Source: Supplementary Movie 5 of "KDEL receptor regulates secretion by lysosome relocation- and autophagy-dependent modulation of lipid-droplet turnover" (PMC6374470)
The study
The authors use cultured human cells to test how the KDEL receptor, a Golgi receptor that senses protein traffic arriving from the endoplasmic reticulum, communicates with other organelles during secretion. They examine the dynein light chain DynLRB1, the autophagy cargo receptor p62/SQSTM1 and lipid droplets.

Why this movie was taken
It is one of a set of live recordings comparing p62 puncta and lipid droplets under different p62 or DynLRB1 variants. H4 cells transiently co-express wild-type p62/SQSTM1-mcherry and DynLRB1-S73D, a mutant mimicking phosphorylation at serine 73 (HA-tagged, not visible here). Lipid droplets are stained with BODIPY 493/503. Colours are not stated for the movie; magenta is presumably p62 and green lipid droplets. Leica SP8 confocal, 37°C. Large view at left; the two panels at right appear to be enlargements of parts of it. The printed clock runs from 00:00 to 09:30, apparently min:s, about 5 s per frame. No scale bar is given.

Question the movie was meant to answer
With this DynLRB1 variant present, how do p62 puncta and lipid droplets behave relative to each other over time, in position, contact and movement?

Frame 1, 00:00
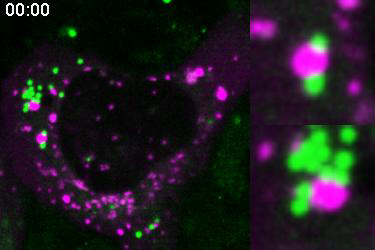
This H4 cell makes p62-mCherry, an autophagy receptor that oligomerises and, as known from other work, binds ubiquitinated cargo and LC3 on forming autophagosomes through separate regions; in liver cells it gathers on droplets and helps autophagy reach them [PMC5614958]. Its lipid droplets, neutral-lipid stores wrapped in a phospholipid monolayer, take up BODIPY. They can be consumed by lipases or by autophagy (lipophagy). DynLRB1 is a light chain of dynein, the motor that carries cargo toward microtubule minus ends, usually near the nucleus. The S73D form imitates phosphorylation, so the experiment asks whether that state lets p62 and droplets meet, stay attached and travel together.

At the start, p62 is already in two forms: many small puncta crowded along one side of the dark nucleus, and a few large bodies, probably oligomeric assemblies or autophagic structures. Droplets are far fewer and partly clustered. One large p62 body sits against a droplet cluster beside the nucleus, another is flanked by droplets at opposite ends, and a small punctum beside the cluster also touches a droplet. A third large body, beyond the opposite side of the nucleus, has no droplet near it. Signals overlap only at the borders, suggesting droplets docked on p62 rather than enclosed by it, though light microscopy cannot prove membrane contact. Most small puncta have no droplet, but p62 outnumbers droplets so heavily that this alone does not show selectivity. Whether the pairs are tethered or merely crowded together depends on their movement.

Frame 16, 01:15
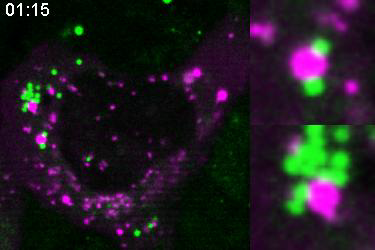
The p62-droplet contacts hold for the full 75 s while much of the surrounding p62 keeps moving, which favours tethering over chance crowding. The isolated large p62 body keeps a droplet at each of two opposite sides, and the trio shifts only slightly, as a unit. Beside the nucleus, the other large body stays pressed against its droplet cluster, and a small p62 punctum also stays on the cluster's far flank. Neither assembly makes a long directed run, so dynein is not visibly hauling them at this stage, and the droplets show no clear shrinkage or engulfment.

Small droplet-free puncta behave differently. One creeps along the cluster's outer side, then between 00:30 and 00:40 sweeps round the base of the assembly, covering more than a body's diameter in 5 s, and is out of view by 00:45. That burst is probably motor-driven, and it passes without docking. On the cluster-bound body's droplet-free side, a p62 protrusion appears by 00:25, a separate punctum lies there at 01:00, and a protrusion is back by 01:05. This could be small p62 structures touching and leaving, or brief fusion and budding; the images cannot distinguish these.

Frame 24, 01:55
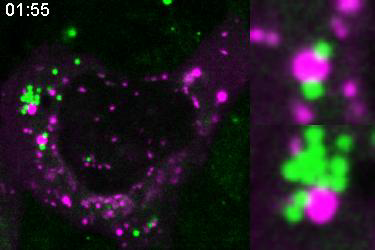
The p62-droplet assemblies stay docked while small p62 structures come and go around them, so the tethering outlasts this local traffic. The protrusion on the cluster-bound body is now better explained: at 01:20 a separate punctum lies just off its droplet-free side, by 01:30 it is farther away and faint, and then it is gone from view. The body is left rounded and not obviously smaller. That fits a small p62 structure touching and departing, although budding of a little material remains possible. No droplet leaves with it, and the body keeps its contacts with the cluster.

At the trio, both droplets hold their opposite positions. A droplet-free punctum arrives near one of them by about 01:40 and lingers through 01:55, still separated by a gap, so proximity alone has not produced docking. Elsewhere, small puncta keep shifting, so transport continues in this cell. The docked assemblies only jiggle, perhaps because they are bulky or anchored, and the droplets still show no clear consumption.

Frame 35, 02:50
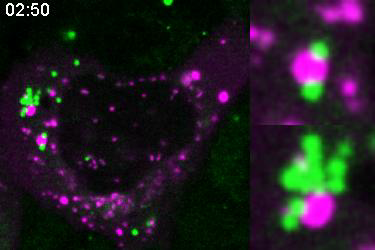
The two large p62 bodies hold droplets for another 55 s, but the cluster-bound one loosens its grip on part of its cluster. The nearest droplet pair on the nuclear side, pressed against this body at the start, now stands off its surface, and the arc of the body's rim in contact with the cluster shrinks from about 80° to about 50°. Neighbouring droplets and the smaller pair at its side stay attached, so the tether acts droplet by droplet. From about 02:10 a faint p62 patch also marks the outer side of the droplet docked at the body's flank, without encircling it.

The trio keeps its geometry, whereas the droplet-free punctum that had lingered beside it drifts away between about 02:05 and 02:30 without docking. Nearness alone is still not enough to make a stable pair.

The small p62 punctum on the cluster's far flank overlaps the droplets briefly at 02:15, returns to the edge, then at 02:50 lies over them again. It has probably slipped into a crevice between droplets, or above or below one. Engulfment would need p62 to surround a droplet, which is not seen. Neither large assembly makes a directed run, so this interval offers no sign of dynein hauling docked droplets.

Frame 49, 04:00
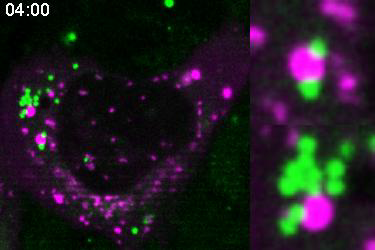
The small p62 punctum that overlapped the droplet cluster works its way back out, which supports the idea that it was lodged in a crevice or lying above or below a droplet. It sits deep between droplets at 03:00, is on the outer flank of the projecting droplets by 03:15, and stays there through 03:35 apart from a brief dip inward. By 03:50 a faint punctum lies beyond that flank, near the outermost droplet, and it is still close by at 04:00. If it is the same punctum, it slid along the droplets before loosening its hold; one leaving and another arriving cannot be excluded. No droplet follows it, so this contact looks weak and mobile.

The large p62 bodies stay docked for a fourth minute, but the cluster-bound body now meets its cluster over only about 45° of its rim, half the starting contact, and a clear gap separates it from the droplet pair it first touched. Its hold therefore persists through a narrower foothold. Size is unlikely to be the whole explanation for lasting contact, because a small p62 punctum beside the cluster has also kept its droplet since the start. Neither assembly makes a directed run, and the docked droplets neither shrink clearly nor become surrounded by p62.

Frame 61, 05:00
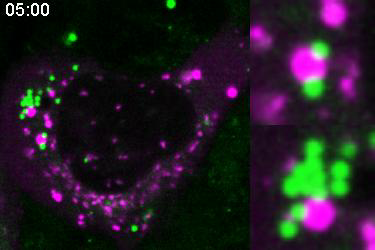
The small p62 punctum regains close contact with the droplet cluster, so my suggestion at 04:00 that it was loosening its hold now looks premature. From beside the outermost droplet it reaches the notch at that droplet's base by 04:05-04:10, swings back toward the droplet's tip at 04:25, then settles on the cluster's shoulder from about 04:35 and is still there at 05:00. If this is one punctum throughout, its attachment is probably weak but renewable, letting it wander over droplet surfaces without pulling any droplet away. The faint p62 patch on the outer side of the droplet docked at the large body's flank persists. That could be a second contact, but it does not encircle the droplet.

Between the two large assemblies, a droplet-free p62 structure changes from irregular to a more upright, rounded form, perhaps by turning or because two bodies rearrange; it docks with neither. Both assemblies hold droplets at five minutes, the cluster-bound body still through its narrowed contact, without directed transport or clear droplet consumption.

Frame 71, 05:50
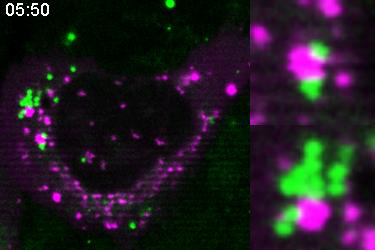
Small p62 structures stay mobile while the two large p62 bodies hold their droplets, now for nearly six minutes. The punctum on the cluster's shoulder slides to the lower flank by 05:10, climbs back by 05:40, and lies slightly off the droplets at 05:50. This back-and-forth suits a weak, renewable hold better than motor-driven travel. Meanwhile the cluster-bound body's contact with its cluster widens again, from about 50° to about 80° of its rim around 05:35, so the earlier loosening was reversible. Two p62 puncta lie near its droplet-free side by 05:50, still separated by a gap.

The clearest directed movement involves elongated p62 carriers beyond the nucleus's far side. A short line lies in the gap below the p62 group there at 05:20, and by 05:25 a protrusion sits on the group. At 05:35 a longer line extends from the group; by 05:40 it has moved along its own axis to p62 already touching a droplet near the cell edge, and by 05:50 it has merged with that p62 from view. This was probably a tubule or a fast carrier smeared during scanning, riding a microtubule; its motor is unknown. It reaches a droplet's p62 but carries no droplet.

The ragged droplet outlines at 05:50 coincide with scan striping, so they are not evidence of lipid consumption.

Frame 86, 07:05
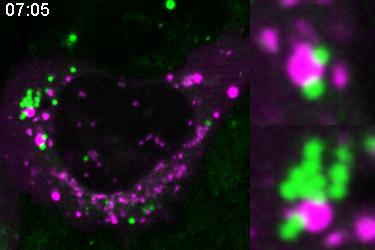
The small wandering p62 punctum finally parts from the droplet cluster, while the large p62 bodies hold droplets past seven minutes. It fades at the cluster's shoulder around 06:00, is gone by about 06:10 and has not clearly returned, so its renewable hold has ended or it has left the focal plane. No droplet goes with it.

The trio's body takes on p62. A faint strand reaches its side away from the neighbouring punctum from about 06:15, becomes a distinct protrusion by 06:35, and is a blunt bump at 07:05 with a faint patch beyond, more like a structure settling onto the body than a passing touch. As this happens, the two docked droplets slide over the body toward each other, on the side facing the neighbour: the distance between them falls by about a fifth from its starting value. The trio's geometry is therefore not fixed, although both contacts hold. The neighbouring punctum stays close without clearly docking.

At the cluster, the faint p62 beside the flank droplet comes to border more of it near the large body by 07:05, perhaps widening the contact but not enclosing the droplet. A thin p62 arc joins the row of puncta along the far nuclear edge at 06:00, which could be a tubule or aligned carriers. Droplet outlines are smooth again, without clear shrinkage.

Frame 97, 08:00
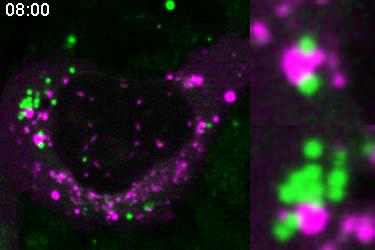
The trio's p62 body probably absorbs the p62 that had settled on it, and its droplets shift over the surface without being released. At 07:10 the bump rounds into the body, whose outline is then about a tenth larger than in the first minutes and stays so; the other large bodies do not grow. Until 07:35 its upper droplet sits on the shoulder nearest the neighbouring small punctum. Within about 10 s it moves some 30° toward the top of the body, while p62 bulges into the space it vacated by 07:45 and still does at 08:00. The other droplet keeps its place, so simple rotation of the whole trio is unlikely. The neighbouring punctum stretches by 07:15 and looks like two by 07:25-07:40; its upper part then fades beside the bulge. Either that part joined the body and pushed the droplet aside, or the enlarged body remodelled itself. The tether holds but can slide.

At the cluster, the outermost droplet becomes separated from its neighbours by 07:55-08:00, with no p62 on it. The large p62 body keeps a broad contact with the rest, and the small p62 patch still lies beside its flank droplet. Docking now reaches eight minutes, without a directed run or engulfment.

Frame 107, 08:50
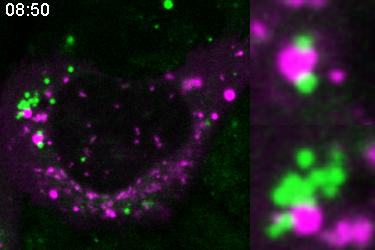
The droplet cluster rearranges itself while its base stays held by the large p62 body. From about 08:15 a droplet at the cluster's top shifts toward the neighbouring column of droplets. By 08:25 it bridges the two groups as an arch, which compacts by 08:50. Separate lobes remain visible, so this looks like regrouping rather than fusion. The moving droplets carry no visible p62, so other contacts or cytoplasmic motion probably shift them, while p62 anchors only those it touches. Faint p62 appears beside the detached outermost droplet at 08:35-08:40 but is gone by 08:50, another brief visit.

The trio's p62 body draws its bulge in by about 08:25, and a shallower bulge rises on the same side by 08:40-08:45, leaving a broad shoulder at 08:50. The upper droplet swings slightly, nearer the neighbour when the bulge is in and back toward the top when it is out, which suggests that the moving p62 surface carries or pushes the droplet. Both droplets stay attached and the neighbouring punctum stays separate, apart from faint p62 between them. Docking approaches nine minutes without directed travel, engulfment or clear droplet consumption.

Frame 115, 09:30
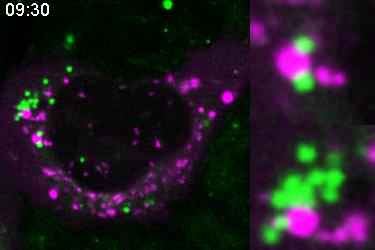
The trio's p62 body releases p62 while keeping both droplets. A p62 bulge grows between the droplets by 09:05, becomes a distinct lobe beside the lower one at 09:10, and draws back by 09:25. At 09:30 the body is round again, and a second punctum abuts the long-standing neighbour. The lobe probably left and reached it within one frame, and the body's outline in that frame is the smallest of the recording, about a tenth below its early size. That favours budding or loss of a structure that had been resting on the body over mere reshaping, although it rests on a single frame.

At the cluster, p62 from the adjacent droplet-free group stretches into a beaded chain toward the large body by 09:05 and nearly touches it at 09:30, without clear merging. The arch of droplets loosens into separate lobes, supporting regrouping over fusion.

Over nine and a half minutes, then, p62-droplet docking persists while individual droplets slide, one pair at the cluster is lost, and small p62 contacts turn over, without a directed run of either assembly, engulfment or clear droplet consumption. Whether S73D causes this stability needs the other variants for comparison.

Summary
P62 oligomerises and, as known from other work, links ubiquitinated cargo to autophagic membranes. In this H4 cell, two large p62 bodies each hold lipid droplets from 00:00 to 09:30: one has a droplet at each end (the trio), and the other sits against a droplet cluster. A small p62 punctum beside the cluster also keeps a droplet, though that droplet is faint by the end. Most small p62 puncta lack droplets and keep moving. One roams over the cluster, overlaps it at 02:50, returns close to it by 04:10 and is lost from view by about 06:10, taking no droplet along.

The docked assemblies remodel. The cluster-bound body's contact with its cluster halves by about 04:00, as a nearby droplet pair lifts off, and widens again by 06:00. The trio's body takes on p62 from 06:35 and is about a tenth larger from 07:10, while its droplets slide toward each other and one then swings away as a bulge forms (07:40-08:00); a lobe at 09:10 precedes a smaller body at 09:30. Droplets at the cluster's top regroup from 08:15 while its base stays on p62. The cluster assembly drifts by about one body diameter in all, as do nearby free droplets, so that drift need not be motor transport. Neither assembly makes a directed run, and no droplet is visibly engulfed or clearly consumed.

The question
The movie answers the descriptive question clearly for two large assemblies in one cell, but only partly for p62 overall. With DynLRB1-S73D co-transfected, large p62 bodies and droplets stay in contact and move together over small distances throughout (00:00, 02:50, 05:00, 08:00 and 09:30), although individual droplets can slide or detach. Some small puncta come near without docking (01:40-02:30) or dock only for a time. Roughly a quarter to a third of this cell's droplets lie beside p62, about twice what random placement would give.

The movie alone cannot say whether S73D causes the docking, because the mutant is invisible here. In the companion S73A recording, where p62 is much denser, droplets lie beside p62 no more often than chance. Yet one droplet there overlaps p62 for minutes, so lasting contact is not unique to S73D, and the companion recording of p62 without a DynLRB1 variant also shows about twice the chance level. These are one or two cells each, so they suggest a loss with S73A more than a gain with S73D. The movie neither resolves membrane contact nor shows that dynein or lipophagy acts on these droplets.

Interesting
Lasting contact does not simply follow p62 size. Two large bodies and one small punctum keep droplets, another small punctum lets go, and a third large body, beyond the far side of the nucleus, has none, but no droplet comes near it. What the droplet surface carries, such as ubiquitin, could matter more. Confidence is moderate, given so few structures. Measuring contact time against p62 size and droplet ubiquitin, with oligomerisation-defective p62 as a comparison, would test this.

The trio's p62 body gains and then loses material while its droplets slide. In other cells, p62 bodies are round and occasionally fuse, yet behave as gels that recover from bleaching over about nine minutes [PMC7782522], as long as this whole movie. The shape changes could therefore mean a slowly deforming condensate, or a membrane-bound structure exchanging vesicles. The change is clear; its cause is uncertain. Photobleaching half the body, plus correlative electron microscopy, could separate these; microscopy elsewhere has found p62 layers enwrapping droplets when autophagy is stalled [PMC12669770], a state this movie could not resolve.

p62 forms a row of puncta along the nuclear edge at 02:50, a line that moves along its own axis at 05:35-05:40, and an arc at 06:00. These may mark microtubule tracks or tubules. Confidence is low, because frames 5 s apart cannot separate tubules from aligned carriers. Faster imaging with labelled microtubules, then nocodazole or dynein inhibition, would test it.

